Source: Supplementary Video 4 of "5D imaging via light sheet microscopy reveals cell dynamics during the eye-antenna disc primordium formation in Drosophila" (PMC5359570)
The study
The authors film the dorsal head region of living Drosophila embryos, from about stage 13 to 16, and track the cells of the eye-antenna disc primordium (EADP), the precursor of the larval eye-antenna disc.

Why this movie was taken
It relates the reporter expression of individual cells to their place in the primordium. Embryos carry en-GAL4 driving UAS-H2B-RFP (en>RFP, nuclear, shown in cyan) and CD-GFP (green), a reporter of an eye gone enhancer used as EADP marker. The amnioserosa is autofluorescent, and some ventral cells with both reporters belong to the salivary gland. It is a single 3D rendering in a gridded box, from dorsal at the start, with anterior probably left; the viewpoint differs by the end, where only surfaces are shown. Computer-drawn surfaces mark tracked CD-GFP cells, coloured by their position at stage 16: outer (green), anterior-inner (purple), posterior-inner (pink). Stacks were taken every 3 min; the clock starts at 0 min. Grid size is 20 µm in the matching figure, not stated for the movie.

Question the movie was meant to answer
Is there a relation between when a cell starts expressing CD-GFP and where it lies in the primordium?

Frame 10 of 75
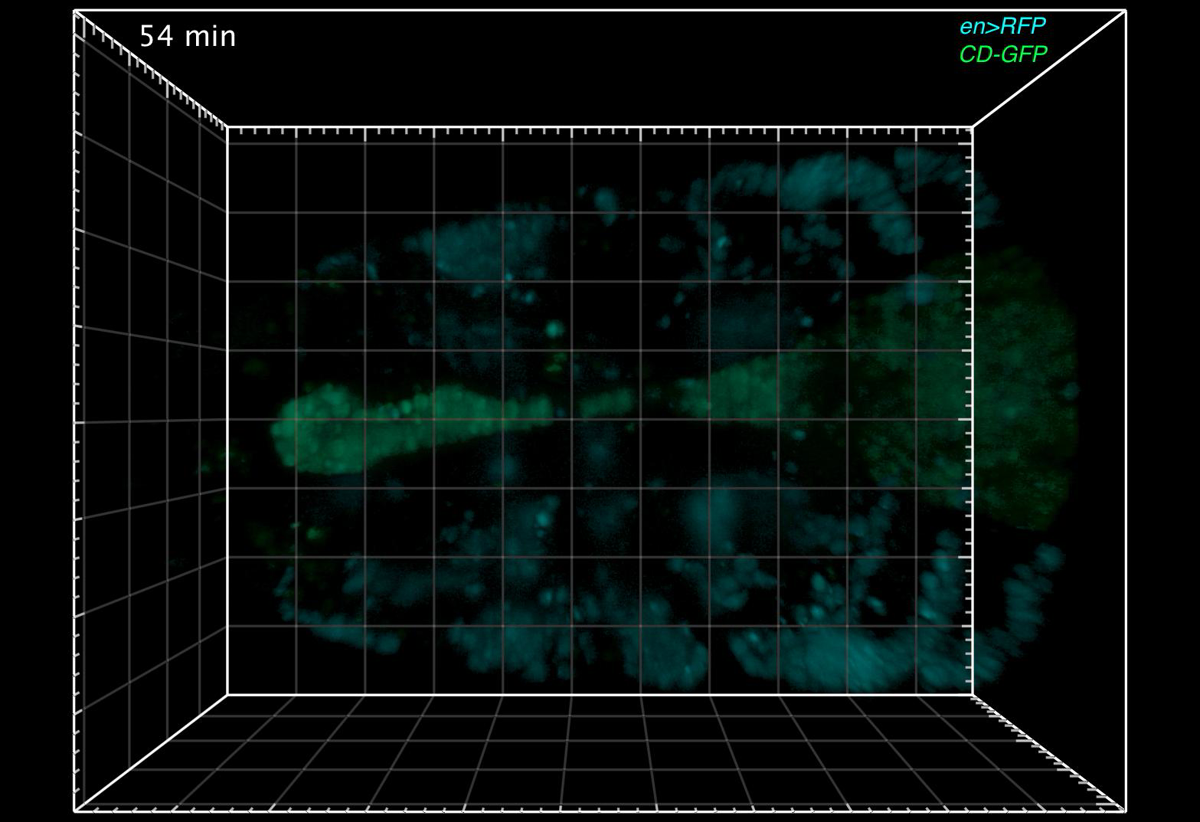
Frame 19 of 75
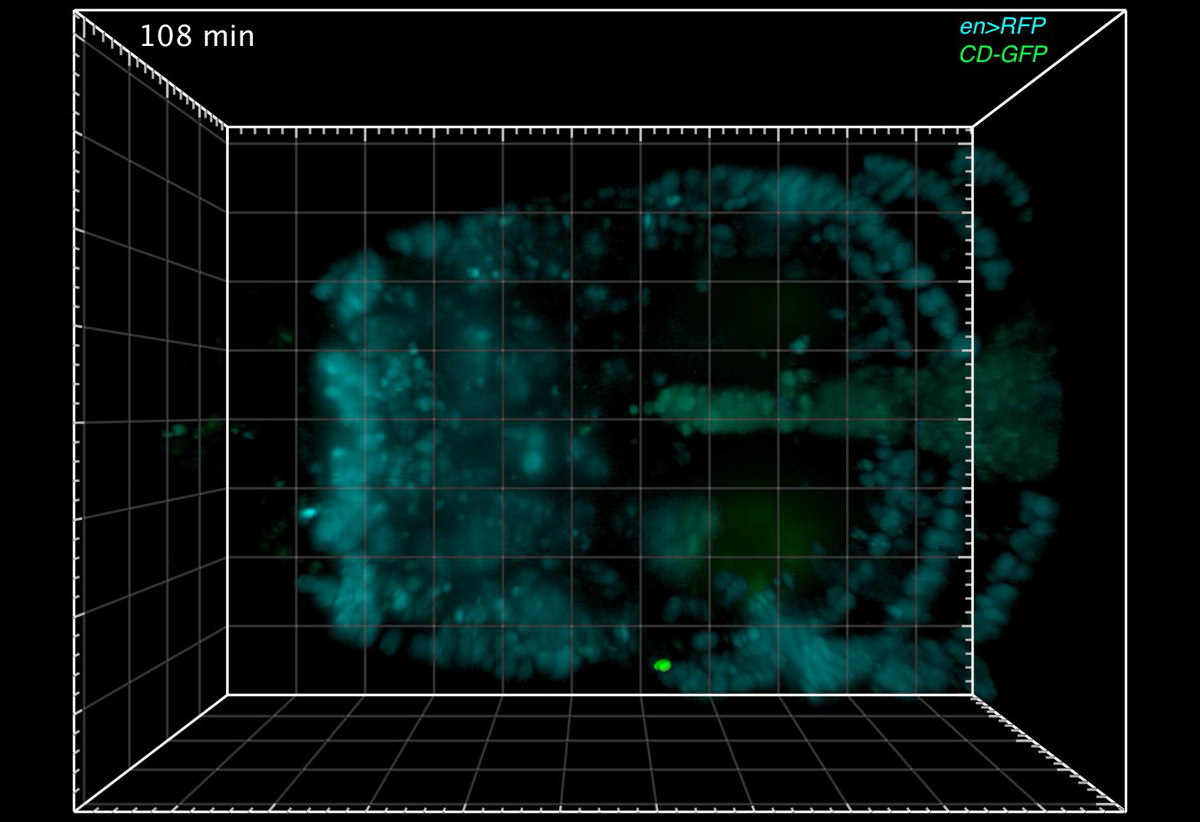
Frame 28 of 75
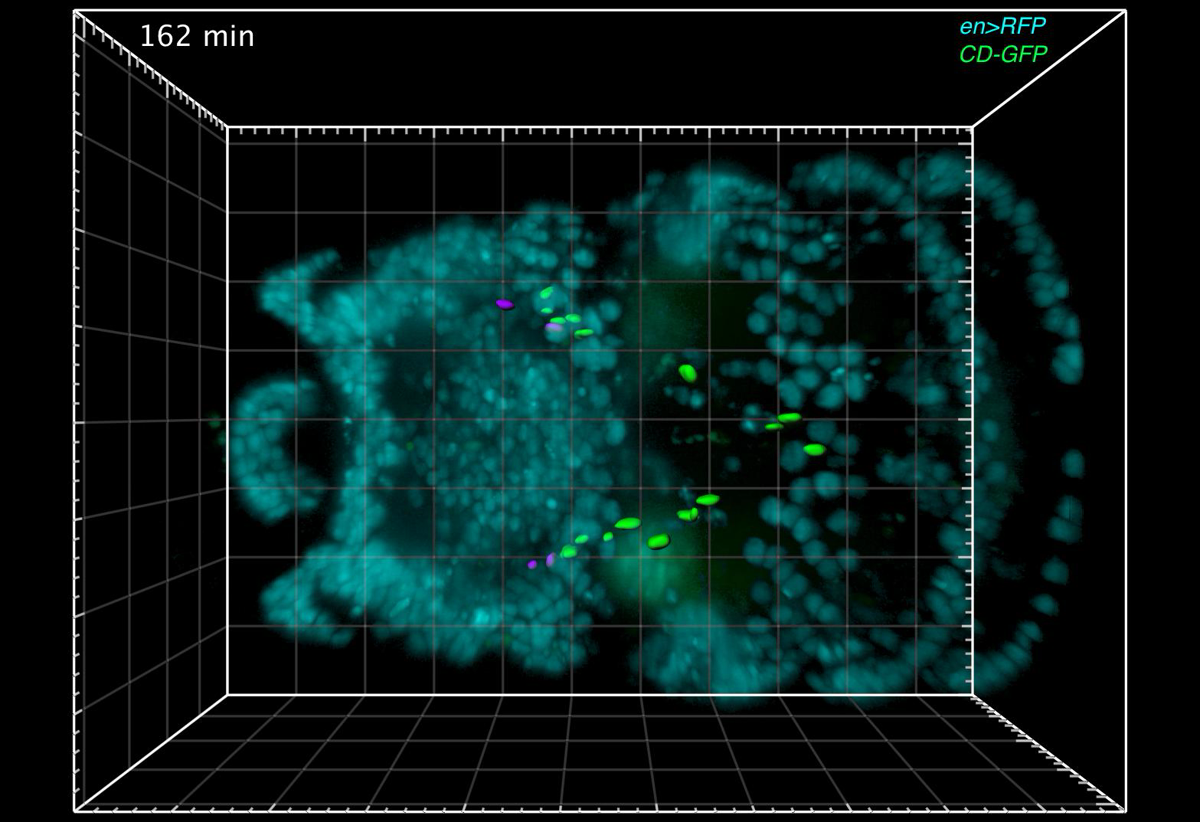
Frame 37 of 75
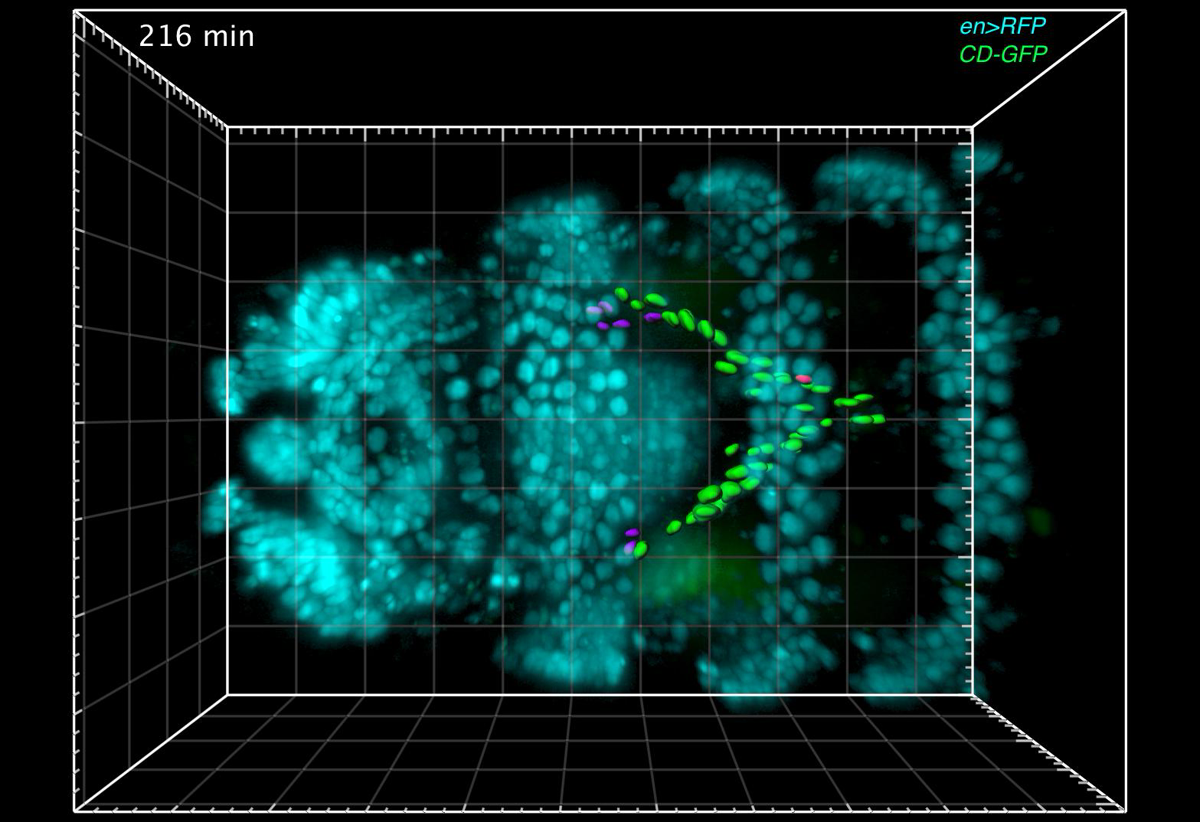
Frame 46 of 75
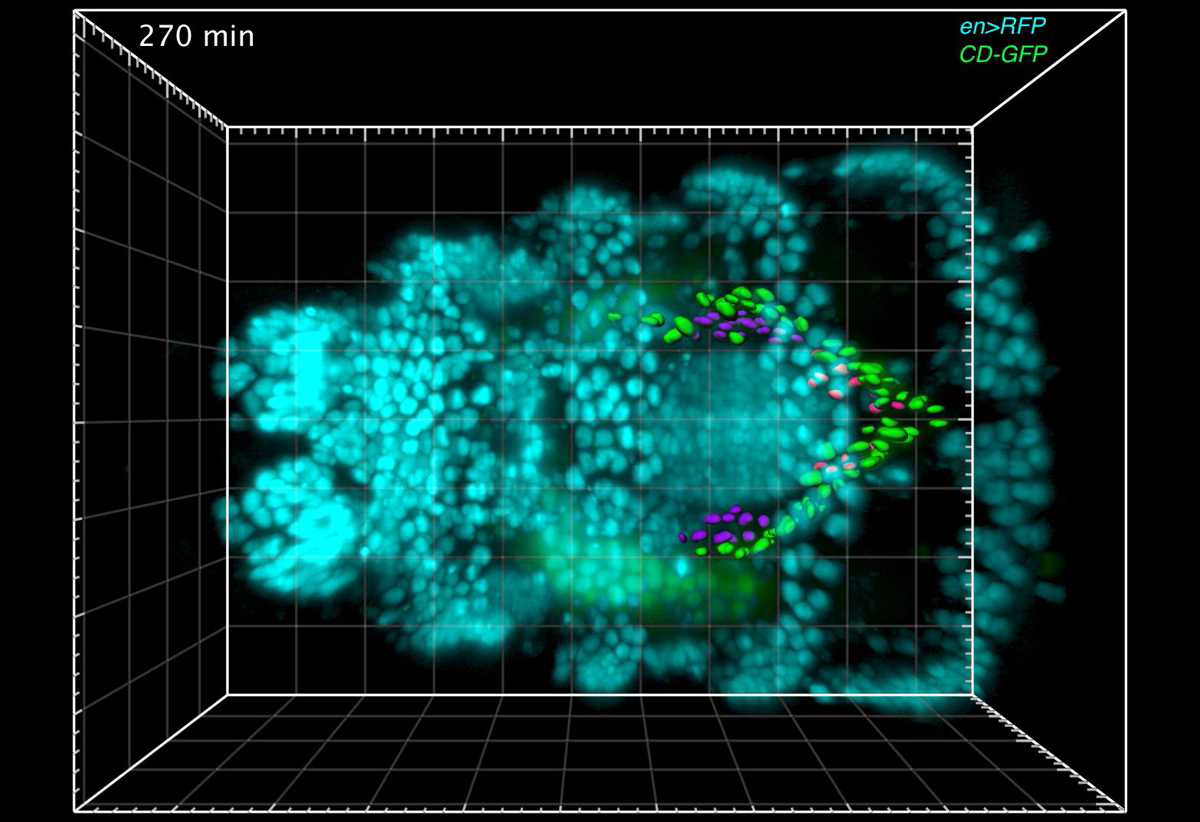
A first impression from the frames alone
The side that leads in CD-GFP onset swaps between cell classes. Frames: the first tracked outer cell appears on one flank by 78 min, while the opposite flank has none until about 120 min. At 144 min the first side has a row of about seven outer cells and two or three anterior-inner cells; the other side has about two outer and one anterior-inner. The order then reverses. By 192 to 222 min the lagging side has about four to six anterior-inner cells against about two on the early side, and the first posterior-inner cells (210 to 258 min) also show mainly on the lagging side. At 270 min the sides look roughly matched. Inference: a fixed bias such as better illumination of one side would favour the same side throughout, so it does not easily explain a swap. The two sides may run independent schedules for each class and then converge. A detection bias that changes as tissue moves, or uneven tracking, could still produce it.

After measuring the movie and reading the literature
Left-right lead in reporter onset changes sides
In one fly embryo, more outer cells of the future eye-antenna tissue light up first on one side while inner cells light up first on the other, but the difference is no larger than chance could give and its cause cannot be tested in the movie.

Limits first. Whether the side difference is biology or detection needs raw GFP per cell on each side; in this rendering the reporter is near background before onset. Whether outer and inner cells swap sides in other embryos cannot be tested, because only this movie codes layer. The whole-movie test of the swap gave p=0.061-0.198 in six versions.

The eye-antenna disc primordium is two arms meeting in a V. Every drawn surface is a cell judged positive for the eye gone reporter, so surfaces per arm give an onset curve. The reader's pattern is there in this one embryo. Outer cells start at 78 min at the bottom and 114 min at the top, 2 v 7 (top v bottom) at 144 min. Anterior-inner cells start with a one-cell bottom lead, are level at 162 min, then lead at the top: 7 v 2 at 228 min, 10 v 4 at 246 min, 10 v 10 at 276 min. From 162 min the top leads in 16 of 20 frames and ties in 4. The outer bottom lead holds in 31 of 34 frames with my main count but only 21 of 34 with another midline and no splitting.

The inference of separate schedules is not supported. No class differs significantly by side, and the low p-values near 246 min are uncorrected. Onsets were tracked back by hand. The bottom is brighter in mean engrailed signal in 34 of 34 frames, though only 26 of 34 by the 95th percentile, and its gland is two to three times brighter. Haze near bottom anterior-inner cells is about double at 222-234 min, but not before, not at 246-258 min, and it is higher again at 270 min when counts are level. So a fixed bias could contribute in both directions, yet it is not shown and does not fit the whole time course.

A second embryo (Movies 1-3) has an early bottom lead, CD-only 1 v 7 at 126 min, and levels by 234 min. Its haze in Fig. S3 is on the other, later side. The paper plots its left and right totals crossing, with the first cell on the right (Fig. S5a), and pools sides in its class plots.

Verdict: real counts, a small left-right imbalance of a kind the paper already plots, cause untested. Side-resolved raw intensities from the three tracked embryos would settle it.

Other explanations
(a) Mainly a detection artefact: about 35%, within the combination above. Evidence for and against is given there; not shown.
(b) Mainly real, random bilateral asynchrony with catch-up, no class rule: about 40%, also mostly within the combination. For: left and right totals cross and converge in Em1. Against: manual onsets, uneven visibility.
(c) Independent left and right schedules for each class (the reader's reading): about 5%. For: opposite leads at 246 min (p=0.010-0.047); anterior-inner top lead survives all midlines. Against: whole-movie test p=0.061-0.198, one embryo, classes assigned later by stage-16 position.
(d) Directional left-right asymmetry: below 3%. For: bottom/left leads in most early counts in both embryos. Against: Em1's first CD+ cell is on the right; left-right is labelled for Em1 (Fig. 2, Fig. S3) but not in this movie.
(e) One side developmentally ahead: predicts the same side leads in all classes, not seen.
(f) Occlusion or projection: minor to moderate; outer counts change with splitting and midline, anterior-inner hardly.

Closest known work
Nearest, opened: PMC5359570, the source paper. Same: Fig. S5a shows left and right CD+ totals exchanging the lead and converging in another embryo. Left as new: only the split by outer/inner class in this embryo, which is not significant over the whole movie. Opened in part: PMC8126411, chick facial mesenchyme movements fluctuating between symmetry and asymmetry; different tissue, and movement rather than onset. Abstract only: PMC3544345 (Xenopus eye field, usually right first) and PMC13015903 (Drosophila brain asymmetry). Six searches gave no report of onset by side and class in this primordium.

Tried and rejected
Calling it an artefact outright: rejected, because haze and crossover do not match in time. Re-scoring onset from rendered GFP: signal near background although the amnioserosa is detected. Saying outer cells lead at the bottom throughout: withdrawn, since it fails for unsplit counts at midline 414. Class test in Em1: Movie 2 colours code EEC status, giving CD-only 1 v 7 at 126 min, 3 v 11 at 138 min, 32 v 34 at 234 min. Movie 1 raw GFP too dim until about 246 min. Movie 5 shows one primordium.

